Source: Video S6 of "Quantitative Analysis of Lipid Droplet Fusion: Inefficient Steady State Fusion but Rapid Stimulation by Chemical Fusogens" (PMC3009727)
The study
The authors use live microscopy of fibroblasts and 3T3-L1 adipocytes to follow how lipid droplets move, contact each other and change in size and number, in normal medium and after adding various drugs.

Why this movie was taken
It is a close-up of droplets in a differentiated 3T3-L1 adipocyte expressing perilipin A-YFP, a marker of the droplet surface; the lipid core is not labelled. The text presents it as a detail of the movie of cells given 200 µM propranolol (a beta-adrenergic receptor blocker), made from rendered confocal z-stacks. The caption instead names another movie, of 50 µM SR 59230A, so the drug is not fully certain. Single panel; the label appears dark on a light background. The printed clock runs from 0 to 29 min over 60 frames, about 30 s apart; when the drug was added relative to 0 min is not stated. No scale bar is visible.

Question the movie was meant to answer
What happens to the surface, size, number and arrangement of neighbouring droplets over time under the drug?

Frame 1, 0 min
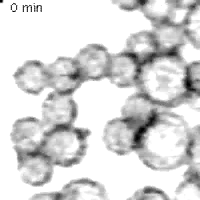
This adipocyte stores its fat as triglyceride in lipid droplets, each an oily core bounded by a single layer of phospholipid and coated with perilipin A. Perilipin A-YFP outlines that surface, so the pale interiors are unlabelled fat. In adipocytes generally, perilipin A restrains lipases at rest; beta-adrenergic signalling through PKA leads to its phosphorylation and opens the store to lipolysis. The phospholipid layer also keeps touching droplets from coalescing: phosphatidylcholine shields them, whereas cone-shaped lipids such as phosphatidic acid favour fusion [PMC3145623]. The drug is propranolol, because this field is a close-up of the cell in the paper's movie labelled 200 µM propranolol, with the same clock. That dose far exceeds what receptor blockade needs. Propranolol is also widely used to inhibit phosphatidic acid phosphatase [PMC11721541], so altered surface lipids are as plausible a route as lost receptor signalling.

At 0 min the droplets remain individual, round and coated, though crowded into chains and clusters around two much larger droplets. Perilipin signal is strongest where neighbours meet, notably between the lower large droplet and its two small neighbours. Two apposed coats, summed in the rendered stack, could explain this, though local perilipin enrichment is possible. Touching is not fusion: boundaries still separate most neighbours. Since the time of drug addition is unknown, this may not be an untreated baseline.

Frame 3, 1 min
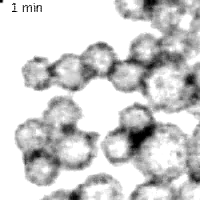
The droplets are rearranging as separate bodies over this first minute, with no visible fusion or loss. Two contacts open: the chain pulls away from the left-hand cluster beneath it, and the small droplet between the two large ones parts from the upper one as the lower large droplet shifts away. Partners that separate with both coats intact had touched, or only overlapped in the rendered stack, without joining their oil cores. Cytoskeletal or cytoplasmic movement could produce such small displacements, so they need not be a drug effect.

Between the lower large droplet and its two small neighbours, perilipin signal broadens from a narrow band into a patch filling their shared junction. Perilipin may be gathering there, or the droplets may be sliding over one another in depth so that more coat is summed. Dark spots at other contacts come and go, favouring caution. The three droplets keep similar sizes, so there is no sign yet of fat passing between them.

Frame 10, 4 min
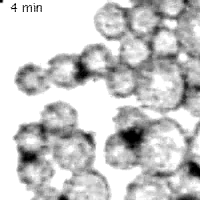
The droplets keep reshuffling without fusing, while dense perilipin signal becomes a lasting feature of a few contacts. The patch shared by the lower large droplet and its two small neighbours persists and is compact by 4 min. Similar patches build up between the two leftmost droplets of the left cluster and, from about 3 min, between the second and third droplets of the chain. Other contacts stay pale or, like the one below the cluster's top droplet, fluctuate, so touching alone does not produce a patch. That makes a passing overlap less likely and suggests coat protein gathered at these junctions, or tiny, densely coated droplets wedged there; stable stacking in depth remains possible.

In the left cluster, the lower-left droplet parts from its larger neighbour, which meets the droplet below, so contacts remain reversible. The partners flanking each patch keep roughly their sizes, giving no clear sign of fat transfer.

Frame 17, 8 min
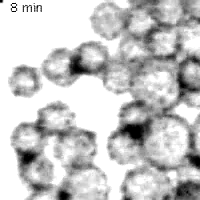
The droplets now sort into contacts that hold and contacts that let go. The three perilipin-rich junctions noted earlier persist without clear further growth, and each travels with its partners. As the chain shifts, its second and third droplets keep their patch between them, while the end droplet, which lacks a comparable patch, separates by 8 min with its coat intact. In the left cluster, the pair flanking a patch also stays together as space widens between it and the larger neighbour. This co-movement further weakens the idea of chance overlap and suggests a physical link, perhaps clustered coat protein or a small, coated droplet wedged between partners. Too few contacts are visible to show that the patches cause adhesion.

From about 6 min, the two large droplets draw together and the small one between them meets the upper one again, yet distinct outlines remain. No fusion or clear fat transfer is visible, so the junctions can last minutes without the oil cores merging.

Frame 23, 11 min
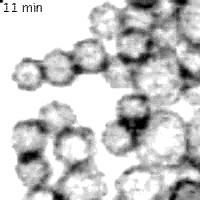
The first fusion in view happens at the margin: beyond the upper large droplet, two sizeable droplets that met across the edge of this close-up become one within one roughly 30-second step just after 10 min. The full-cell movie of the same adipocyte shows both partners outlined at 10 min and a single larger droplet midway between them one step later, of about the size pooled fat predicts. That is coalescence, not a droplet moving in, and its speed suggests that the phospholipid layers failed at the contact. A strongly coated droplet that stands out nearby by 11 min was already present as a paler one, so it more likely shifted in depth or was recoated than formed anew.

Elsewhere the contacts prove reversible in both directions. The chain's end droplet, which had come away by 8 min, meets its neighbour again around 9 min and stays beside it through 11 min, both coats still outlined. Cytoplasmic or cytoskeletal motion could bring them back together, though an unseen link is possible. My earlier split into contacts that hold and contacts that let go was therefore too firm.

The perilipin-rich junctions are not fixed either. From about 10 min the patch between the chain's second and third droplets thins to a narrower band while the pair stays together. The left cluster's patch persists, and the one beside the lower large droplet spreads along the three-way boundary. Coat protein may be redistributing, or the partners rolling in depth.

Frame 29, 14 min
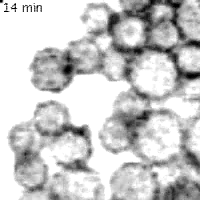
Two droplets of the chain now fuse: the end droplet and its neighbour become one rounded droplet between 12 and 13 min, within about one 30-second step. The product's diameter, roughly 1.3 times either partner's, is about what pooling both cores would give, so one sliding behind the other is unlikely. Neither partner visibly shrank beforehand, favouring abrupt coalescence over slow fat transfer. Probably the phospholipid layers failed at the contact, a pore opened and surface tension rounded the oil. Pooling leaves about one-fifth less surface, which could explain the product's denser perilipin signal.

This pair had recently re-met at a contact without a dense patch, so patches do not mark where fusion must occur. The patch toward the third droplet condenses by 14 min, while those in the left cluster and beside the lower large droplet weaken, making my "lasting" label too strong.

Above the upper large droplet, two stacked droplets give way within one step just before 14 min to one that lies midway between them. It is wider than either and about as large as their pooled fat would make it, so this is probably another fusion, although crowding in depth blurs the outlines. Drug-altered surface lipids remain a guess.

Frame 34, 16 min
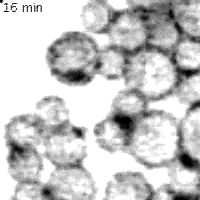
The chain's newly fused droplet now coalesces with its next neighbour, again within one roughly 30-second step just after 14 min. The single round product, centred between the former partners, has about the diameter expected from pooling their fat, and it abuts the small droplet beside the upper large one without merging. Surface tension probably drove the rounding once the monolayers failed.

This time the merging contact carried a dense perilipin patch, so such a patch neither prevents fusion nor is required for it. The patch survives its junction: it stays on the product for about two minutes, broadening along its lower side. Two summed coats can no longer explain it. Likelier candidates are clustered coat, surplus surface folded up as area was lost, or a tiny attached droplet.

In the left cluster and beside the lower large droplet, the patches that had weakened condense again while their partners stay separate. Whether the drug lowers the fusion barrier remains untested here.

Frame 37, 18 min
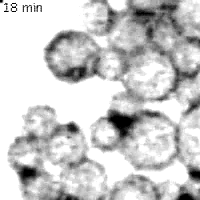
The left cluster abruptly rearranges because the droplet at its foot most likely fuses with a neighbour just outside this close-up. Within one roughly 30-second step just after 17 min, that lowest droplet disappears, and the full-cell movie of this adipocyte shows a larger droplet in place of it and the one it touched, about as large as their pooled fat predicts. Rounding of the oil opens space, and the cluster follows: the leftmost droplet, its perilipin patch and the small droplet beneath the patch are drawn downward together, and the cluster's top droplet sinks against its neighbours. None of these merges, so one coalescence can pull a whole group of attached droplets. The patch travelling with both its partners again suggests physical linkage.

Another patch now sits on the free surface of the cluster's larger droplet, away from any visible junction, and the chain's fused droplet keeps its own, now partly pale inside. Summed apposed coats cannot explain these; clustered coat or tiny attached droplets could. The patch beside the lower large droplet broadens while its partners stay separate, although the upper small one slips partly behind the upper large droplet.

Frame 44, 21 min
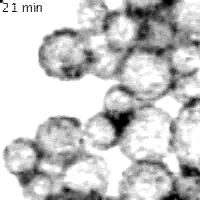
The left cluster loses a boundary as its top droplet and its larger neighbour fuse within one roughly 30-second step just after 21 min. The single round droplet sits nearer the larger partner's position and has about the diameter pooled fat predicts. Neither partner had visibly shrunk, so abrupt coalescence again fits better than gradual transfer. A dense arc of perilipin stays on the product where the larger partner carried its free-surface patch, while the leftmost droplet remains distinct beside it. Coat domains can apparently outlast oil pooling.

The three droplets around the largest patch stay separate, and the upper small one re-emerges with its coat intact, confirming overlap rather than fusion. A droplet below rises against the lower large one; it looks wider from 20 min and may have absorbed a small neighbour, though the field edge hides part of it. The small droplet that moved down with the leftmost one at 17 min is clear beneath it and still separate.

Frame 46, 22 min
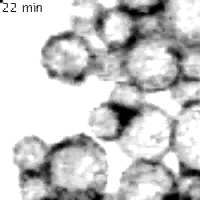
The left cluster keeps coarsening: the droplet formed by fusion just after 21 min now coalesces with the wide droplet below it. Both are still outlined about 30 seconds earlier, then one round droplet lies between their former positions, with about the diameter their pooled fat predicts. As in the chain, a fusion product fuses again within minutes. The dense perilipin arc survives on the product's upper rim, so coat domains appear slow to disperse. The leftmost droplet is drawn inward but keeps its outline, as if tethered, and perilipin fills the narrowing gap between it and the product.

In the same half-minute, the upper large droplet probably absorbs the smaller, grey-looking droplet above it: their dense boundary disappears, the large one shifts that way, and a perilipin hook appears on its rim. Any enlargement is only about as slight as so small a partner would give. Overlap or merger with another neighbour remains possible. The droplets around the largest patch move with it without merging.

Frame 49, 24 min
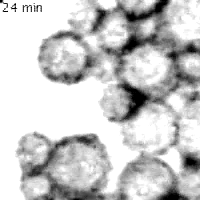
The small droplet wedged between the two large ones most likely fuses into the upper large droplet. It is still outlined at 23 min and gone within one roughly 30-second step. The upper large droplet enlarges slightly and shifts toward its vacated place, about as pooling their fat predicts. Fusion with the other small droplet is the main alternative, since that neighbour also moves toward the gap, but it does not grow enough. It was probably pulled along as the oil rounded up.

These two droplets had met repeatedly since about 8 min, so long association can end in abrupt coalescence, as if failure of the monolayer were rare and local. The large perilipin patch survives but exchanges a partner: it now lies among the upper large, lower large and remaining small droplets. It therefore probably adheres to droplet surfaces and is carried along as they rearrange. In the left cluster, the leftmost droplet stays separate and the product keeps its dense arc.

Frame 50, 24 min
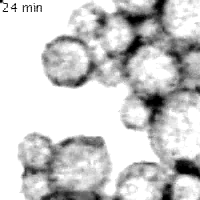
The lower large droplet, so far separate despite its many contacts, now fuses with the still larger droplet to its right. Their shared boundary is lost within one roughly 30-second step, and one rounded droplet lies between their former positions, nearer the larger partner. The field edge cuts off much of the partner here, but the full-cell movie of this adipocyte shows it whole: its diameter is about 1.4 times the lower large droplet's, and the product's is roughly 1.6 times, as pooling the two fat cores predicts. The speed again points to monolayer failure and rounding by surface tension.

The fusing contact carried only a thin perilipin band, while the far denser patch on the opposite side survives without its partners merging. As the product's near edge retreats, the small droplet is pulled after it, still joined at the patch, which shrinks to a compact core with a narrow tail. This is strong support for mechanical linkage there, but the linker is unknown. Perilipin beneath the product also widens, perhaps gathered as surface area fell. The left cluster does not coarsen further.

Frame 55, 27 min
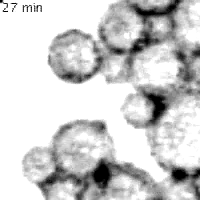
Coarsening continues at two sites, while the best-linked droplets stay apart. Above the upper large droplet, the outermost droplet and its inner neighbour coalesce within one roughly 30-second step around 26 min. The single round product lies nearer the inner partner and has about the size pooled fat predicts. The outer partner looked narrower over the preceding minute, so some fat transfer is possible, although slipping behind its neighbour would look the same.

Just before 27 min the left cluster reorganises abruptly because three of its neighbours apparently coalesce within a single step. The full-cell movie of this adipocyte shows the droplet that sat to the right, and two others touching it or each other just below this close-up, replaced by one large droplet whose diameter matches their combined fat. One fusion probably brought the product against the third droplet at once. The rounding oil pushes the cluster's own fusion product upward without changing its size, and the leftmost droplet drops. The dense perilipin knot at the new junction is not newly formed: a compact patch already lay among the cluster's product and the two lower droplets, and it was carried along as two of its partners fused. The three-way patch stays dense and its partners unfused.

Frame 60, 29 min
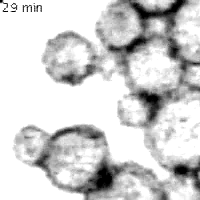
The left cluster coarsens once more: its large fusion product absorbs the smaller droplet directly beneath it. Both are outlined shortly after 27 min; one roughly 30-second step later their boundary is gone, and one droplet, modestly larger and extending downward, takes their place. Its diameter is about what their pooled fat predicts, and the full-cell movie, where the small partner is not cut off, shows it gone rather than displaced. The leftmost droplet swings up and outward but stays attached, as rounding oil would make it do.

Perilipin on the product's upper rim thickens into a cap above the round oil core, possibly coat left over as surface area fell, or a small droplet pressed there. The knot at the right-hand junction and the three-way patch persist without their partners merging.

By 29 min the droplets are fewer and larger, mainly through abrupt coalescence. Monolayers weakened by propranolol could explain this, but without an untreated adipocyte or a known time of drug addition this movie cannot attribute it to the drug.

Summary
The adipocyte stores triglyceride in droplets bounded by a phospholipid monolayer coated with perilipin A; that layer normally keeps touching droplets apart. Until 10 min the droplets in this close-up moved, met and separated with coats intact and no evident fusion, while perilipin gathered into dense patches at some junctions. Coalescence then began: two droplets merged at the upper margin just after 10 min, two chain droplets between 12 and 13 min, and their product took in a third just after 14 min. In the left cluster, the lowest droplet most likely fused just after 17 min, and further fusions followed just after 21 min, at about 22 min and between 27 and 28 min. From about 22 to 27 min the large droplets and their neighbours also coarsened, with varying certainty; three droplets apparently joined in one step just before 27 min. Boundaries were typically lost within one 30-second step, leaving a round product of about the size pooled fat predicts. Local monolayer failure, with surface tension rounding the oil, probably explains this. Several patches outlasted the fusions, and one three-way junction persisted to the end with its current partners unfused.

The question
The movie answers it for the droplets, not for the drug. Droplets become fewer and larger, mainly by abrupt coalescence between touching neighbours: compare the separate chain and left cluster at 8 min with the chain's single product at 18 min and the cluster's large products at 24 and 29 min. The full-cell movie from which this close-up is cut shows other parts of the cell coarsening too. Clear shrinkage of one partner before fusion was not seen, so slow fat transfer has little support here. Perilipin stays on the surface but becomes uneven, forming patches and caps. The drug is 200 µM propranolol, since the field matches that labelled movie frame for frame. Its causal role stays open: there is no untreated adipocyte to compare, the time of addition is unstated, and propranolol both blocks beta receptors and inhibits phosphatidic acid phosphatase [PMC11721541]. Crowding prevents a reliable count, and fat content is inferred from outlines.

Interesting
1. In this region fusion starts only at about 10 min, then recurs, and two products fuse again within minutes. Drug-altered surface lipids might accumulate to a threshold, or fusion might change the product's monolayer. Phosphatidic acid is a candidate, since it promotes fusion of droplets in yeast and in vitro [PMC3145623]. The delay is clear here, but other parts of the cell may have started earlier; its cause is a guess. Test: time fusions from drug addition against vehicle, and measure droplet-surface phosphatidic acid and phosphatidylcholine.

2. Perilipin patches survive fusion and sit on free surfaces, yet neither predict nor prevent merging. They may be slowly mixing coat domains, folded surplus monolayer or tiny attached droplets. I am confident that summed apposed coats cannot explain all of them. Patchy coats also appear on fusing droplets in the paper's SR 59230A movie, so they are not special to propranolol. Test: photobleach the patches, add a neutral-lipid dye, and use correlative electron microscopy.

3. Some unfused droplets move as though tethered: one followed the lower large droplet's retreating edge at about 24 min, joined at a patch, and the left cluster was dragged as a group at 17 min when a droplet beneath it fused. Mechanical linkage is likely there; perilipin as the linker is speculative. Test: pull pairs with optical tweezers, with and without perilipin A or microtubules.

